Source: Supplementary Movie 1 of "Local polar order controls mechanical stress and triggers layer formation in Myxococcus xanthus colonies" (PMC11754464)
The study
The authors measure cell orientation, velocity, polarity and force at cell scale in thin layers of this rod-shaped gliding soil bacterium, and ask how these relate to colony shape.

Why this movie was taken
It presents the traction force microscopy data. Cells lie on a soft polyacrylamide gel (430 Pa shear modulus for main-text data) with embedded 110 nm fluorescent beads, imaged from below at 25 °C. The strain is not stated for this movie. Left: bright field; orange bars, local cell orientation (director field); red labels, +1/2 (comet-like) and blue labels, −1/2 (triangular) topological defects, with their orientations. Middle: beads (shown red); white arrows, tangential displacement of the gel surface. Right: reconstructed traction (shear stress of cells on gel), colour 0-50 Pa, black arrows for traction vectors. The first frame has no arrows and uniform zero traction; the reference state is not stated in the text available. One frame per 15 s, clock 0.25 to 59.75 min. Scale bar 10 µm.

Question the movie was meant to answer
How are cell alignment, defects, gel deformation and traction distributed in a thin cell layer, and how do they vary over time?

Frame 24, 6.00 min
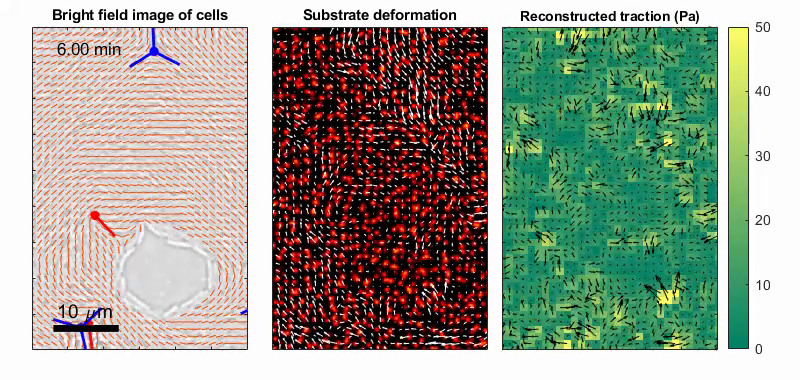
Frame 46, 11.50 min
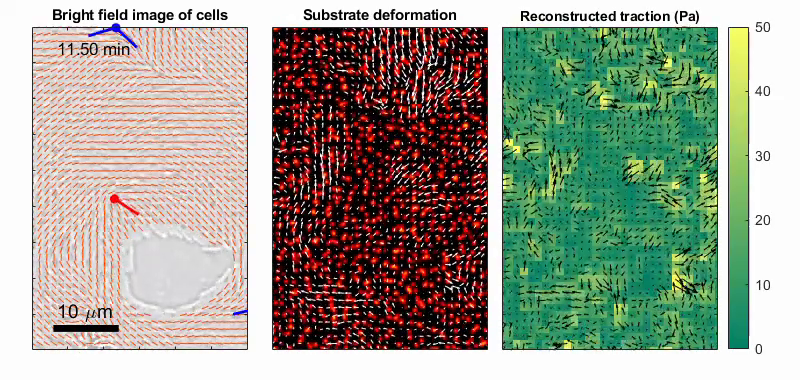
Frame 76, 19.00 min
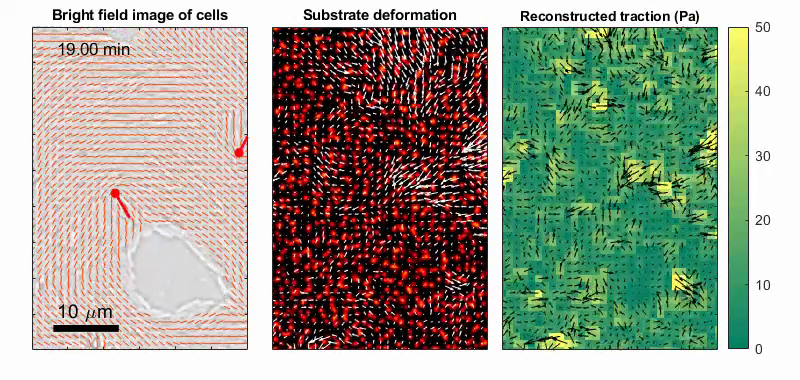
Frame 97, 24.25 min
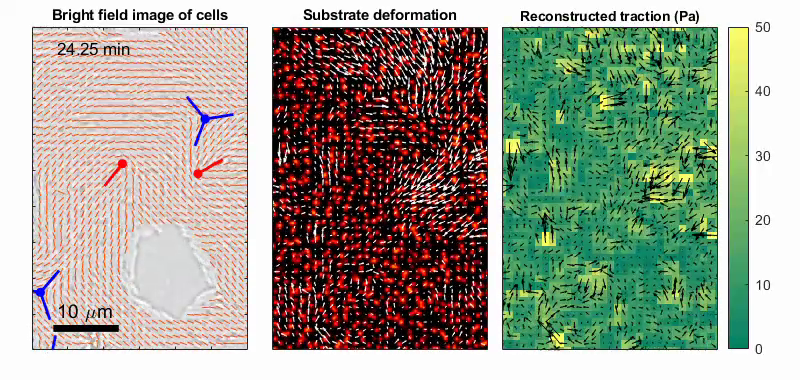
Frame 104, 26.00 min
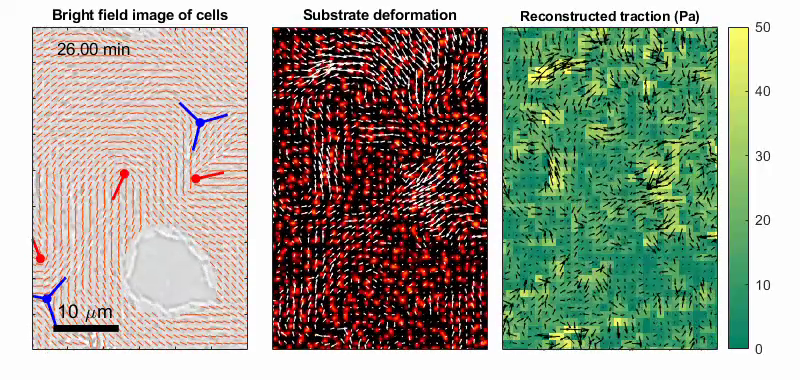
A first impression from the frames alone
The same gel sites are loaded again and again while defects and flares come and go. Seen: a few sites repeatedly lose and regain traction up to the 50 Pa display ceiling, and the notes' mean maps for 30-45 and 45-60 min correlate at 0.8, while site fluctuations lose half their correlation in about 1 min. Inference: either the gel or sheet has places where cells repeatedly engage (slime, an adhesive patch, a local cell group with common polarity), or force present in the probable reference frame is subtracted from every later map. An imprint should add one constant vector per site. The turning and breaking up of gel shift at the flank hotspot shows that a constant vector cannot be the whole signal, but it could be a large part of it.

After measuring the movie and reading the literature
Traction hotspots shift with the chosen zero frame
In one movie of bacteria pushing on a soft gel, about two thirds of the spots that look persistently loaded change when a later moment is taken as zero, a limitation the authors describe in their supplement, although a modest site-to-site unevenness remains unexplained.

The bacteria push on a soft gel and the movie colours each spot by how hard. The first reader saw the same spots light up for long periods and offered two causes: cells keep engaging at favoured places, or the force present at the start is subtracted from every later map.

First, what speaks against my reading. The proper test, imaging the gel with the cells removed, cannot be run. When I change the zero frame, 24 of the 74 strongest sites stay strong at the latest reference, three times chance. And sites differ in how much their colour fluctuates, repeating at 0.49 between neighbouring quarter-hours and 0.21 across the movie, where simulated identical sites give 0.08 and 0.01.

The reader's numbers hold: late maps correlate 0.79 while fluctuations halve in about a minute. Sites do reload: 143 of the 287 ever strongly loaded did so at least twice. But simulated identical sites with slow random force and first-frame subtraction give 131 of 297, so reloading alone does not single out special places.

Frame 1 is the zero: mean traction is nil, then 6.6 Pa one frame later. Moving the zero to any of six later frames removed 33 to 50 of the 74 top sites. With separate zeros for the two late blocks, their agreement drops from 0.79 to 0.42. The identical-site simulation reaches 0.71 of the displayed 0.79, so most of the persistence needs no special places; a site-to-site spread of about 20% roughly supplies the rest.

A fixed imprint is not the whole story. About 0.37 of the late pattern appears within three minutes, but it grows to 0.87 by 45 minutes, and the flank hotspot arises after about 15 minutes. The paper plots a traction spectrum near 1/f, which fits slow change. In the one bare gap, where no cell pulls, traction creeps from 3 to about 12 Pa, so drift, stitching or leakage from the rim also contributes; I cannot divide these.

The authors explain the reference problem: no force-free state was imaged, every pixel carries an unknown constant, and they remove it for analysis. Movie 4, a different and confounded readout, loses the pattern in 3 of 4 reference pairs.

Seen: reference dependence and modest unevenness, in one traction movie. Untested: any cause in the cells, slime or gel. The suspicion was right and is already in print; interest is low.

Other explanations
(1) Pure constant imprint of frame-1 force. FOR: 0.37 of the late vector by 3 min. AGAINST: ramp for 45 min; 3 of 3 inspected sites (flank, crown, gap-right) change by about 15-30 Pa long after frame 1. About 0.03 as sole cause.
(2) Fixed sites of extra cell engagement (slime, adhesive patch) as the main cause. FOR: 24 of 74 hotspots survive; colour-only unevenness 0.49 and 0.21. AGAINST: a 20% spread is enough to match; 143 repeat-loaded sites against 131+-6 from identical sites; no adhesion or slime marker. About 0.12.
(3) Site-fixed measurement noise (bead pattern, PIV boxes) as the source of the unevenness. FOR: bare gel also shows persistent vectors. AGAINST: bead brightness and gradient energy correlate only 0.04-0.08 with traction and fluctuation, though these are crude proxies. Cannot be separated from (2).
(4) Long-lived local polarity of the sheet. FOR: coherent leftward flank episode after about 15 min. AGAINST: polarity and absolute force are not shown. About 0.10 as the main cause; a plausible contributor.
(5) Arrow-decoding error. FOR: simulated error alone raises the vector fluctuation-map correlation to 0.53 and 0.35, close to the 0.58 and 0.42 observed. AGAINST: it does not touch the colour-only result. So the vector fluctuation map is not used as evidence of real fixed sites.

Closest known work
Nearest, opened: PMC11754464 (source). Same: the frame-1 constant and slow 1/f-like traction, which explain most of the finding. Different: no test of which Movie 1 hotspots survive a reference change and no estimate of site-to-site unevenness; that small residue is all that is left as new. PMC9802340 (opened): Serratia colonies on PAA gels show transient 20-µm displacement hotspots, likened there to M. xanthus traction hotspots; transient, at colony edges, no fixed sites. PMC13335583 and PMC5056408 (abstracts only): TFM methods dealing with the stress-free reference; methods, not this system. Sabass 2017 (SI reference 7) was not found in the open set and not read.

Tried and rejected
Masked optical flow under the white arrows: passes a synthetic shift but is noisy where arrows are dense. My Fourier traction agreed only 0.35-0.48 per frame with the authors' map; not used. 'Episodes are mostly single', my earlier wording, withdrawn: 143 of 287 loaded sites repeat. Vector fluctuation-map correlation as proof of fixed sites: withdrawn, decoding error can produce it. Sites uncovered after frame 1 (20.8 Pa against 16.1 Pa under cells): only 696 samples at the gap rim; not relied on. Surrogates have higher neighbour correlation than the data in a check (0.52 vs 0.33) and assume a f^-1 spectrum, steeper than my decoded -0.68 to -0.76.

